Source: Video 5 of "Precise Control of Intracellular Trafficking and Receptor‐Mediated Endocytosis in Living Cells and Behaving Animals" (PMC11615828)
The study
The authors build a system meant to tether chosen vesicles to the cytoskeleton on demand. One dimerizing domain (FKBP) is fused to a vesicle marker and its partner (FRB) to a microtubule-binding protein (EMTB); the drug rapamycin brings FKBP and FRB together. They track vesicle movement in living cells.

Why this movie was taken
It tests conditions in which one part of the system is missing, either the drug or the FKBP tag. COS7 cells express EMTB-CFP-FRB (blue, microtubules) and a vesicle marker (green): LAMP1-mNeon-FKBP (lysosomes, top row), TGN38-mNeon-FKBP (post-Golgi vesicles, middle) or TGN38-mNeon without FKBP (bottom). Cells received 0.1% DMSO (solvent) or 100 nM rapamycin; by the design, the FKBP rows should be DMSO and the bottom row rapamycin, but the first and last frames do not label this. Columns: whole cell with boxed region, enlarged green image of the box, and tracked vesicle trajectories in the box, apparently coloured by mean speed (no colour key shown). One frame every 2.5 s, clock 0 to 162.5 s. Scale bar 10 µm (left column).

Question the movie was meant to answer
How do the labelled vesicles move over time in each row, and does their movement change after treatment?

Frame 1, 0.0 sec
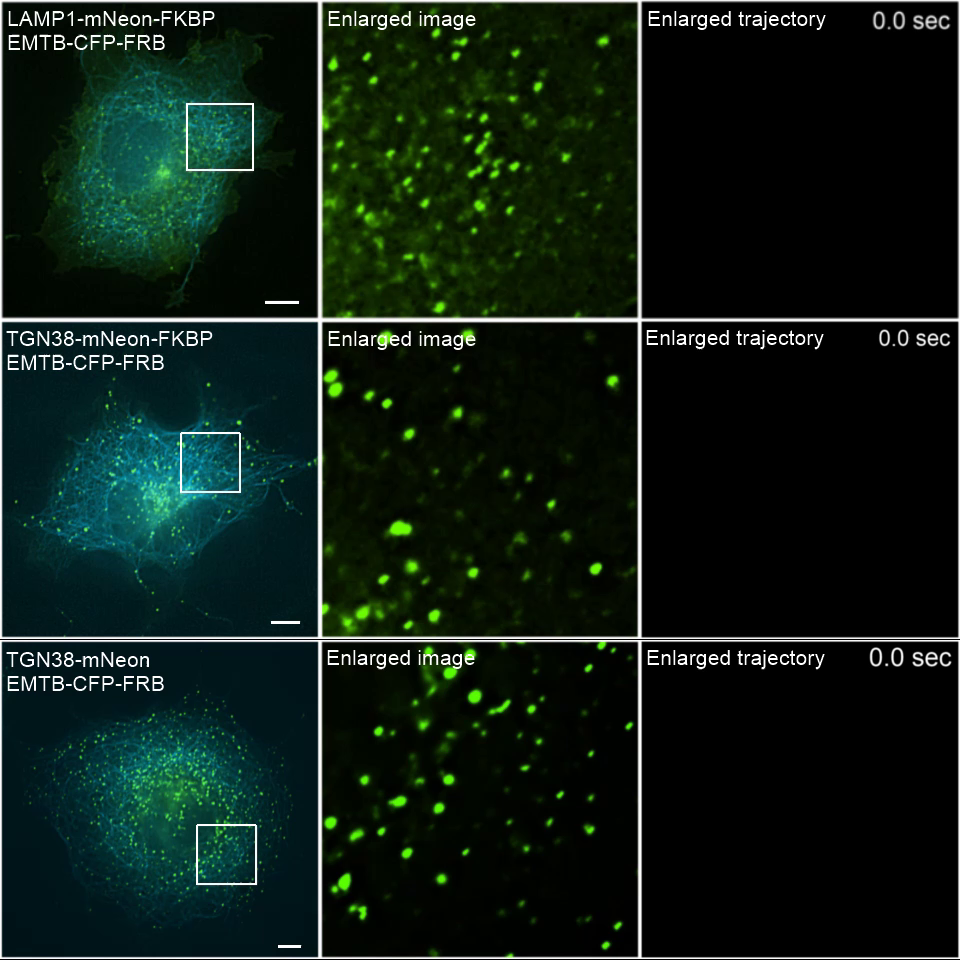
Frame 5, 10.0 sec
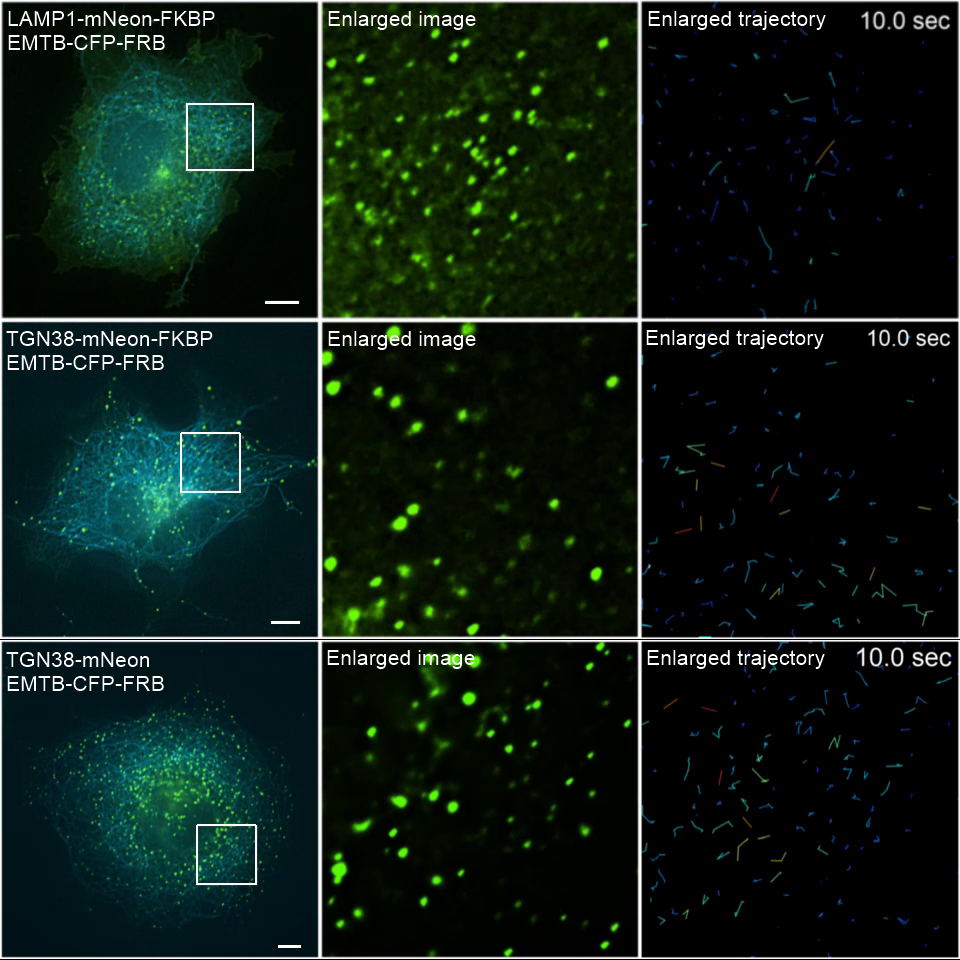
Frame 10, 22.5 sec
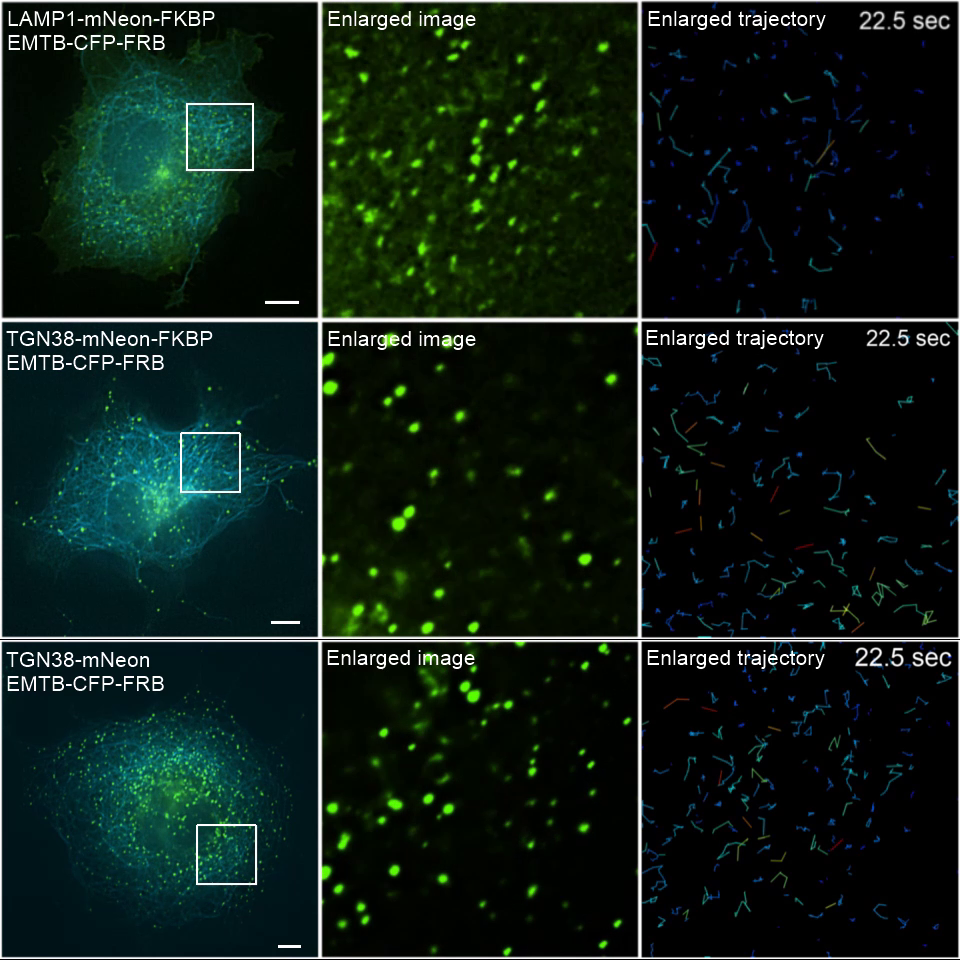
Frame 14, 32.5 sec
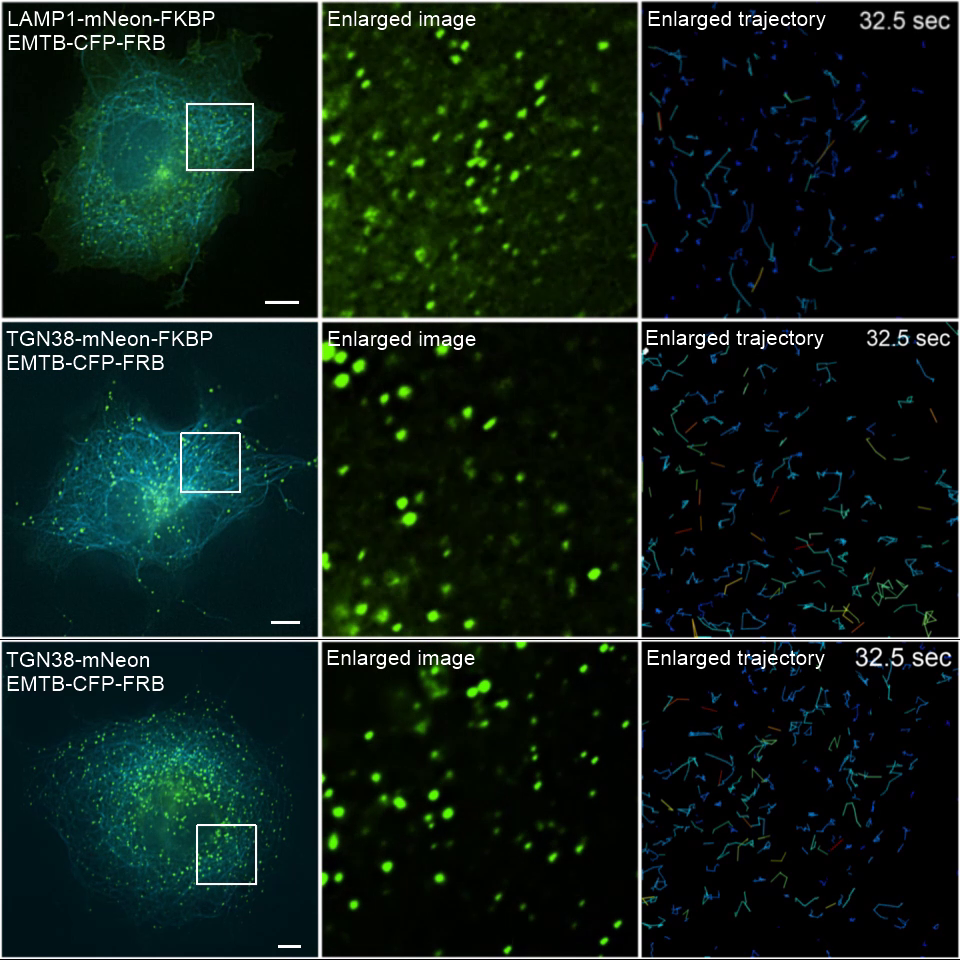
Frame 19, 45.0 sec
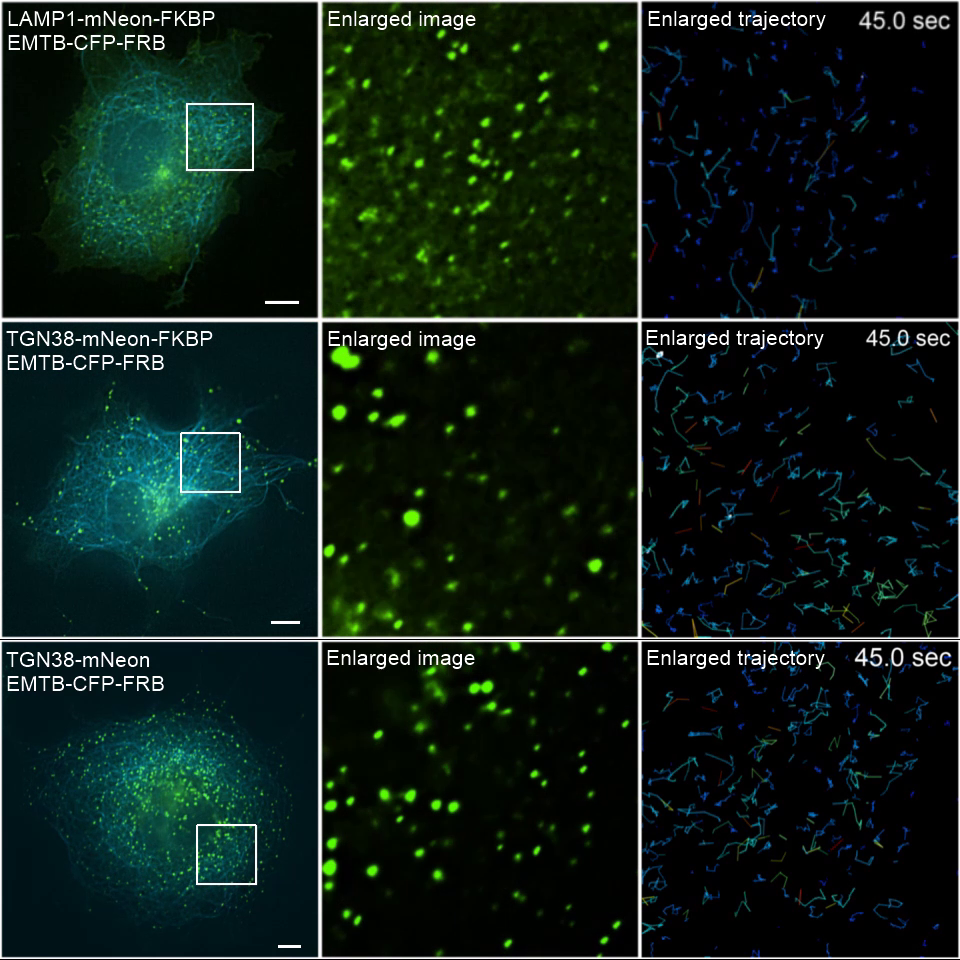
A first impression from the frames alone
Two large TGN38 vesicles tumble around each other for the whole movie without lasting fusion. Seen: one bright body resolves into two puncta, opens a clear gap at 27.5 s, looks like one round body at 45 s and again near 70 s, reopens each time, and turns by more than 90 degrees near 107.5-112.5 s while still paired. Inference: free diffusion should separate two bodies over 160 s, so a reversible link is likely, such as an endosomal tether, a shared ER contact, a thin membrane bridge or a cytoskeletal cage. The link allows rotation, so it is probably small or flexible. Rapamycin is absent, so the engineered link should not be the cause.

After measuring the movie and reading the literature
Two vesicles pair, then lock together
In one solvent-treated control cell, one pair of large vesicles stays together for the whole movie: the two first separate by up to 1.7 micrometres, then form a turning two-lobed body of nearly constant length that does not come apart before the movie ends.

First, what could not be tested: the movie has no lumen or tether marker and the enlarged images are clipped and two-dimensional, so docking cannot be separated from partial fusion, and the cause is untested. The claim covers one pair in one cell.

That pair is real. In the TGN38-mNeon-FKBP cell given solvent only, two large bodies left of centre can be followed in every frame. For the first 35 s they are loosely associated, about 1.1 um apart and opening to 1.7 um at 27.5 s, with a dark gap in frames 4-14. They then touch, swing about each other, and look round at frame 19 and frames 29-30. From frame 33 the object is a rod or dumbbell with centre distance 0.64 +/- 0.05 um, still travelling and turning, about 80 degrees over frames 44-46. Isolated vesicles fitted identically give about half that distance, and total flux shows no step.

Two parts of the first reading fail. The dark gap never returns after frame 14 and a clear waist appears in only 3 of the last 33 frames, so absence of lasting fusion is not shown. And staying within 1.7 um is not strong evidence for a link: independent tracks of large vesicles placed 9 px apart do so for 30 frames in 26-46% of cases.

The late lock is more unusual. Staying within 0.82 um for 30 frames has 0-3% survival in rows 1 and 3, but could not be estimated in the pair's own row, and one fused rod would pass this test trivially. In the same panel 1 of 14 close encounters lasted 60 s, against a median of 5.5 frames. Lasting pairs are not unique: 3 of 31 in S1 TGN38-FKBP, 11 of 83 in S1 TGN38 without FKBP, 1 of 39 in S7 DMSO, with eye-checked examples in S1 and S7. The lock itself was measured in none of these.

The best reading is chance or track-guided proximity followed by docking or a narrow-necked join (inference, about 50%), with fusion into one elongated body the main rival. Pairs without FKBP or rapamycin make the engineered link unlikely; overexpression stickiness is untested.

Figure S5, the figure for this experiment, plots only speeds, as does Figure 1 for related cells. The nearest work opened, PMC7194439, already reports flexible endosome aggregates that do not fuse. What is left is one measured trace: a new example of a known kind.

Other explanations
1. Fusion or hemifusion at about 70-80 s into one elongated or hourglass organelle (about 30%). For: no gap after frame 14 and rarely a waist after frame 30. Against: length stays 0.64 um for 80 s with occasional notches (frames 40, 45, 54) instead of rounding. Clipped images cannot decide.
2. Shared microtubule or local confinement with no link, early phase only (compatible with the best reading; about 60% for that phase). For: axis 217-246 degrees in frames 4-13, third punctum in line at frames 12-13; null persistence within 1.7 um is common. Against: does not by itself give a fixed length while the axis turns.
3. Thin bridge or tubule throughout, one organelle (about 10%). For: short tails at frames 24-27. Against: none visible across the dark gap in frames 4-14; a dim one could be missed.
4. Chance neighbours throughout (about 10%). For: one pair, picked by eye; lasting neighbours in S1. Against: late null, and 1 of 14 encounters.
5. Engineered link or overexpression stickiness. Label is '+ DMSO (90.00 s)', and lasting pairs also occur in TGN38 without FKBP, so FKBP-FRB is unlikely; stickiness of overexpressed TGN38-mNeon is untested.

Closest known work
Nearest, opened: PMC7194439. Live HeLa endosome aggregates whose parts are 'bound by very weak and flexible bonds', with vesicles entering and leaving; the authors suggest EEA1 membranes that tether but no longer fuse. Same: flexible association without prompt fusion. What is left as new: a TGN38 marker, a single pair, and a distance trace that goes from variable to fixed; n = 1.
PMC10397212 (opened): collisions, kiss-and-run and fusion of APPL1/EEA1 endosomes over minutes by lattice light-sheet. Differs: maturation, not a lasting turning doublet.
PMC8186482 (opened): EM of late endocytic organelles with ~25 nm tethers and 'hourglass' profiles. Differs: fixed, VAMP7/8 knockout or CHMP6 depletion.
PMC12143387 and PMC11498936: search summaries only; a HOPS-dependent tethering lock in fly cells, and fast and slow endosome fusion.

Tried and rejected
The first automated pair counts were rejected because top hits were lettering, panel edges or single saturated blobs; a check masks these. Even so, its row 3 hits are mostly single blobs, overlaps or partner changes by eye, including one two-body object that becomes round from frame 41 on (fusion or overlap), which shows that pairs can lose their two lobes. Only 1 of the 2 S7 pairs found by eye passed the a check filter. A first survey ran out of memory. A first single-vesicle control returned no fits and was replaced. Fitted amplitudes suggest the bodies become more equal (8811/5445 to 5858/4820), but clipping and label swaps prevent a content-mixing claim. Partner exchange was looked for and not seen; exchange with an equal vesicle in the round frames cannot be excluded.

